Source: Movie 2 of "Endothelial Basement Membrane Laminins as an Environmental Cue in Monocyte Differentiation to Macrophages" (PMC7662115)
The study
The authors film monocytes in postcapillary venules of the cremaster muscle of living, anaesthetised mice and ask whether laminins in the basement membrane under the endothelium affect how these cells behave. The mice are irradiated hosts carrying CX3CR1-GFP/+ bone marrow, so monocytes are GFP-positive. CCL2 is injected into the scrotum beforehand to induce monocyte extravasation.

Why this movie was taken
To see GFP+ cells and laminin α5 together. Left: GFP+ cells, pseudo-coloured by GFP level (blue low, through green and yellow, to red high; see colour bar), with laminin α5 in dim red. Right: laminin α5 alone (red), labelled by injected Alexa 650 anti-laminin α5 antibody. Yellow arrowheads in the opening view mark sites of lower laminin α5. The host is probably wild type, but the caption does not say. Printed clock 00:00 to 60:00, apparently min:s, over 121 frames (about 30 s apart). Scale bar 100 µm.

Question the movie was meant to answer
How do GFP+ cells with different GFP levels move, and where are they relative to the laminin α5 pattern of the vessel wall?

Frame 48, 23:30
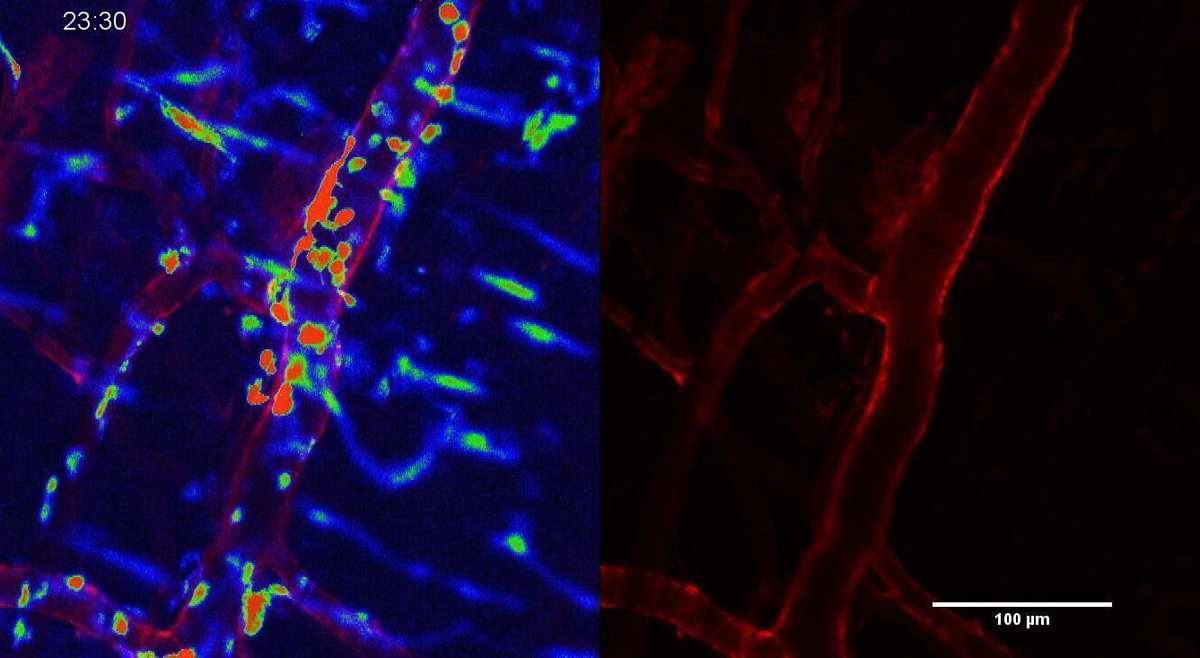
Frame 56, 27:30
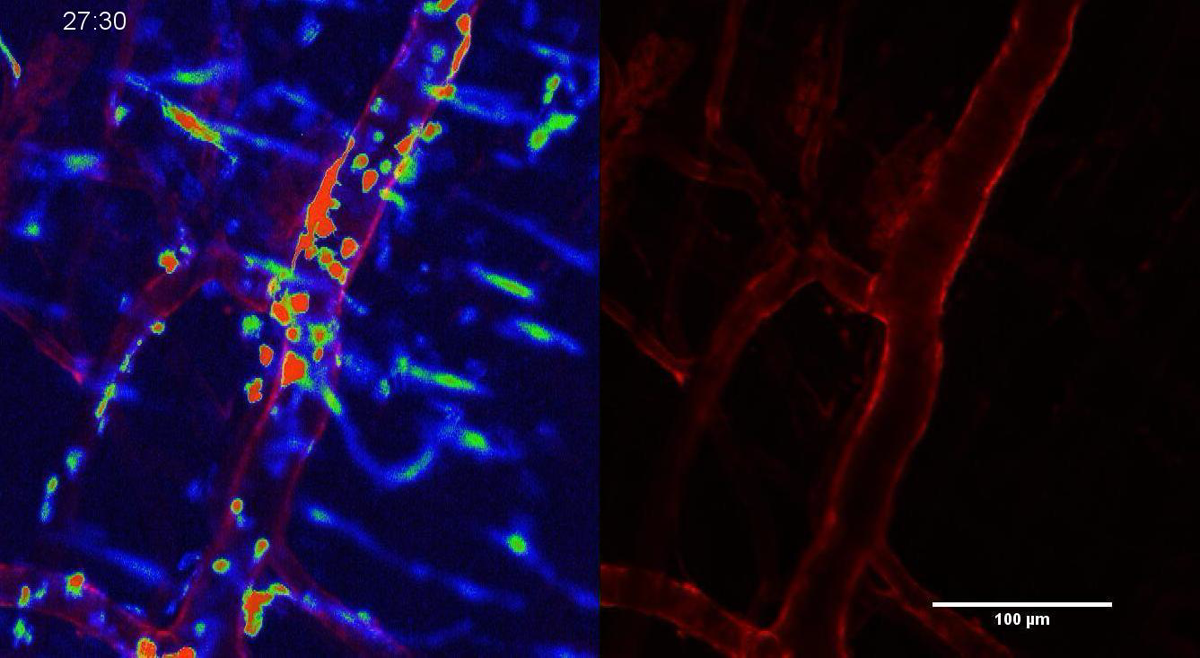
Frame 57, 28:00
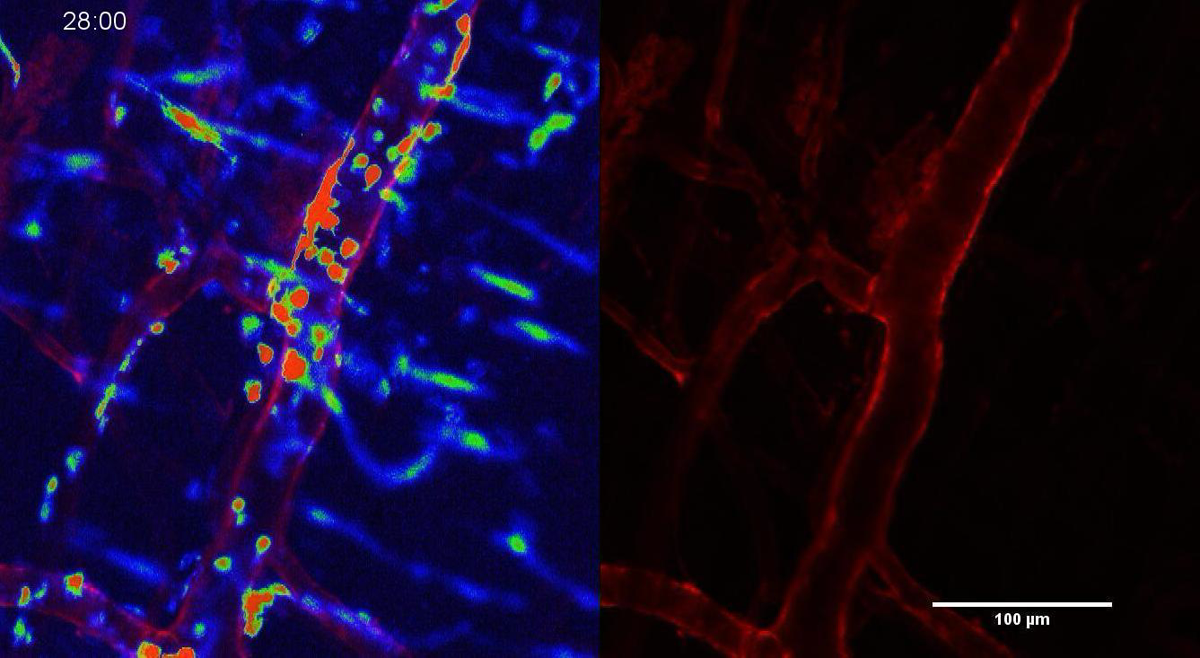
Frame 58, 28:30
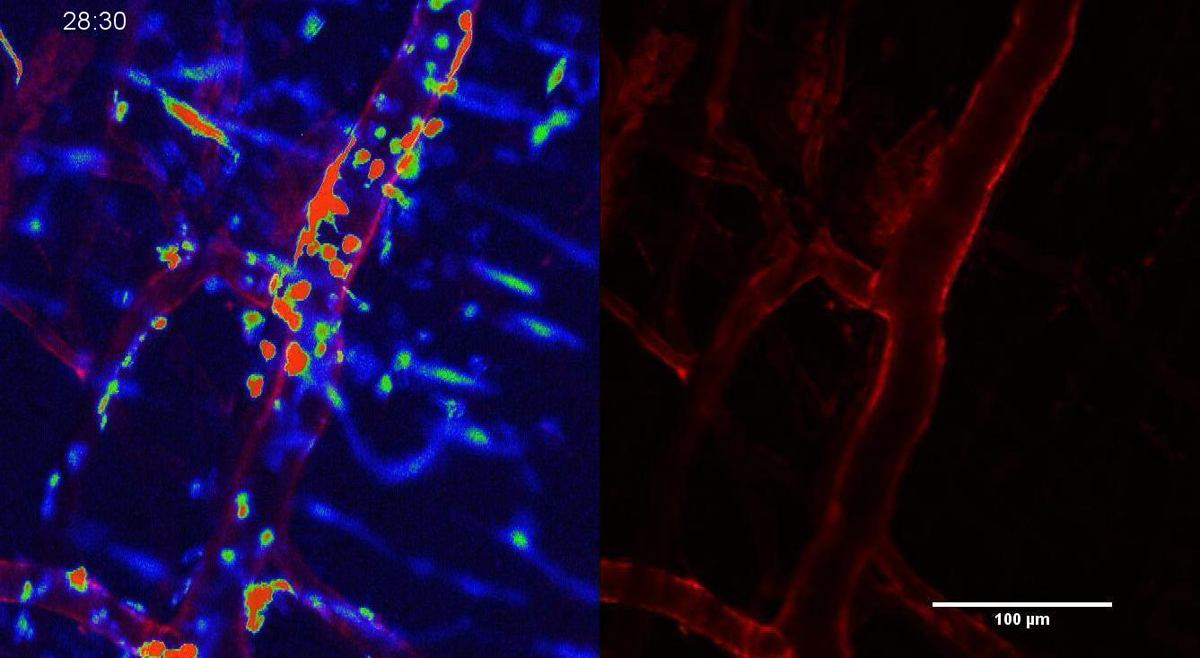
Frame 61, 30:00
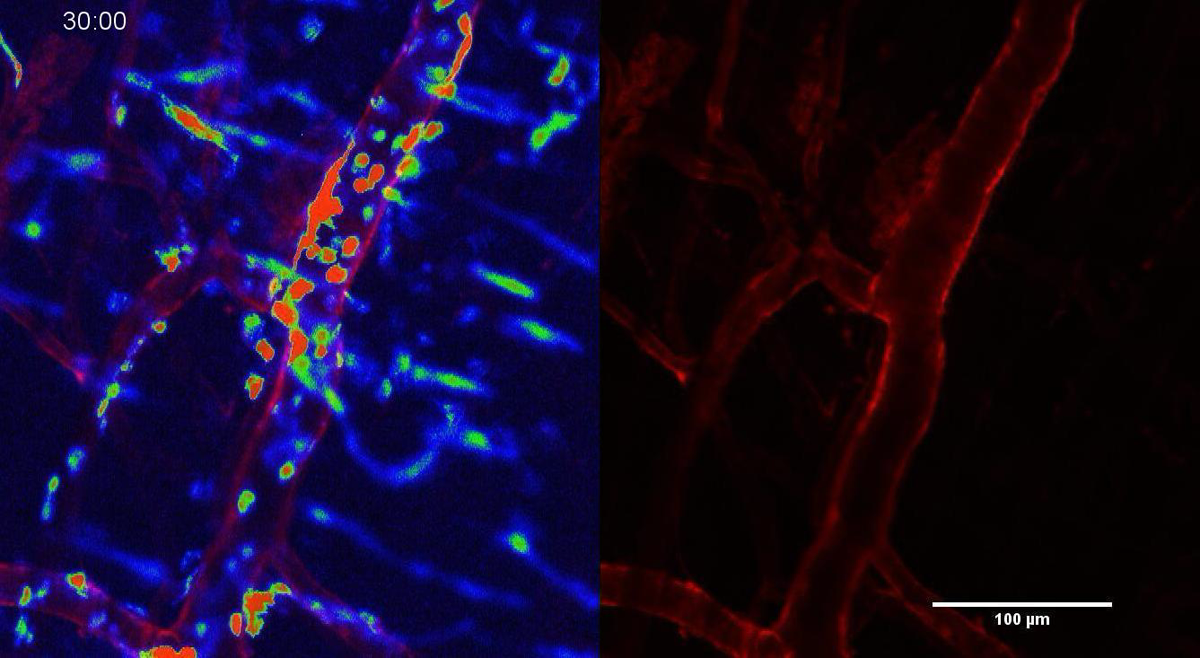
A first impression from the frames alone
Two apparent exits about 20 min apart end at almost the same spot outside the wall. Frames: a GFP-high body lies just outside the α5 line by 23:30 and fades by about 25:30, leaving a thin process there until about 30:00. A second cell thins to a thread inside the wall by 41:00 and re-expands outside from about 44:30. In the close-ups the two outer bodies lie within roughly 5 µm of each other, although the cells approached the wall from opposite ends of this stretch. Known: leukocytes can share exit sites, often at matrix-weak wall between pericytes. Inference: one small portal was used twice. Alternatively, the first cell never left and the later bead is that same cell coming back into focus, which would halve the evidence for exit here. Either answer changes the reading of the movie's clearest event.

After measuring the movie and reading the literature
Two nearby but separate exits, not one portal
In one small vein, two immune cells seen leaving about 20 minutes apart ended up side by side outside, but in this flat view they crossed the wall at spots roughly 12-18 µm apart, one on bright laminin and one at the edge of a laminin gap.

What is missing comes first. The movie is a flat view with no depth, one venule and two followed exits; the only other movie has no labels. The reader's own test, necks more than 15 µm apart, gave 11.5-18 µm depending on the landmark, so it is not decided by that cut.

Two monocytes do leave this stretch about 20 min apart. The first protrudes at frames 41-43, becomes a bead outside and fades by 51-52, leaving a thin process until about frame 66. The second lies in the wall at frames 72-79, is drawn to a thread and re-expands outside by frame 91. Their outer bodies come within 3.2 µm.

The crossings themselves do not coincide in the image. Outside the wall, the first occupies y 286-305 and the second 315-334, leaving 5.6 µm between, and the wall between carries almost no GFP in either event. The second body reached the first one's place by crawling upstream. In projection, 1 of 2 exits lies on bright laminin α5 and 1 of 2 at the edge of the gap under the authors' arrowhead. A small portal used twice is therefore unlikely; one exit region 15-20 µm wide remains possible. Against me, α5 falls most at the first neck (21-28% against 10-12% upstream), so a local change there is not excluded.

The later bright bead is not the first cell returning, because a thread joins it to a cell in the wall. The first cell may reappear instead as a dim body beside the second exit. Its haze disappears as that body appears, and the peak moves stepwise. But brightness doubles, forward and reverse tracks disagree by up to 5 µm, and a frame jump falls at the same time. I give this 60%; a lobe of the second cell or a third cell is the rival. Why the cells met is untested.

The source paper reports a population preference for laminin 511 low sites; Figures 1, 2, S1 and S2 show no single-exit sequence. The nearest opened paper, PMC6456621, shows neutrophils sharing exit hotspots; related work shows matrix-poor exits, hotspots near mast cells and held tails. What is left is one pair of monocyte exits that are neighbours rather than shared: a modest, ordinary result that corrects the first reading.

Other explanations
1. One shared portal: about 15%. For: bodies 3.2 µm apart, lower distance bound 11.5 µm, greater α5 loss at neck 1. Against: non-overlapping footprints, bare wall between, about twofold α5 difference. A point-like portal is disfavoured; one exit region about 15-20 µm wide is not excluded.
2. The later bright bead is cell 1 refocusing: about 3%. Against: the thread to an intramural cell that thins as the bead grows.
3. The dim lower body is a lobe or fragment of cell 2, or a third cell: about 40% together. For: it is linked to cell 2's tip in frames 78-90, its brightness doubles, and the two track directions disagree. Against: the haze vanishes as it appears and the peak moves stepwise.
4. The inner thread is only the static spike at (337,327): rejected; it reaches y about 310 at frame 83 and then retracts.
5. Drift or splice: does not create the two exits, but focus or shift jumps at 57-58 and 72-74 affect brightness.

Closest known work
Nearest opened: PMC6456621. Neutrophil hotspots I and II in cremaster venules; three cells leave one hotspot II within <5 min after the first elongated; 1-2 hotspots per 100 µm. Same: clustered exits, elongated leaving cell. Differs: neutrophils and truly shared sites. Left as new: only a single pair of GFP-positive monocytes leaving at neighbouring, separate points.
PMC9672103 (opened): neutrophil hotspots near mast cells, usually >3 cells in one area. Differs: cell type, labelled pericytes and mast cells.
PMC3448630 (opened): neutrophils use and enlarge matrix low-expression regions at pericyte gaps. Same: exit 2 at an α5-low edge. Differs: exit 1 on bright α5, no pericyte label.
PMC10431918 (opened): stretched uropods held at the basement membrane before detaching. Same: the thin process of cell 1. Differs: neutrophils.
PMC7662115 (source, opened): population preference for α5-low sites.
PMC2712455 and PMC3405501 were not in the open collection and are not used.

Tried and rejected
Drift, focus and repeated-frame checks: no artefact creates the exits. GFP mass balance from the colour bar: red is saturated, so it cannot separate one cell from two. Whole-wall kymograph for further reuse: dominated by long-lived outside signal, so a weak test. α5 loss by band: greatest at neck 1 (28%) but also 27% in a dim band; GFP bleed or cover by the cell not tested; no claim made, and my earlier 'the gap did not visibly open' is withdrawn for neck 1. Handover test for the dim body: leans towards one moving body, not decisive. I ran no control track on an independently known defocused cell, so the tracker is unvalidated.

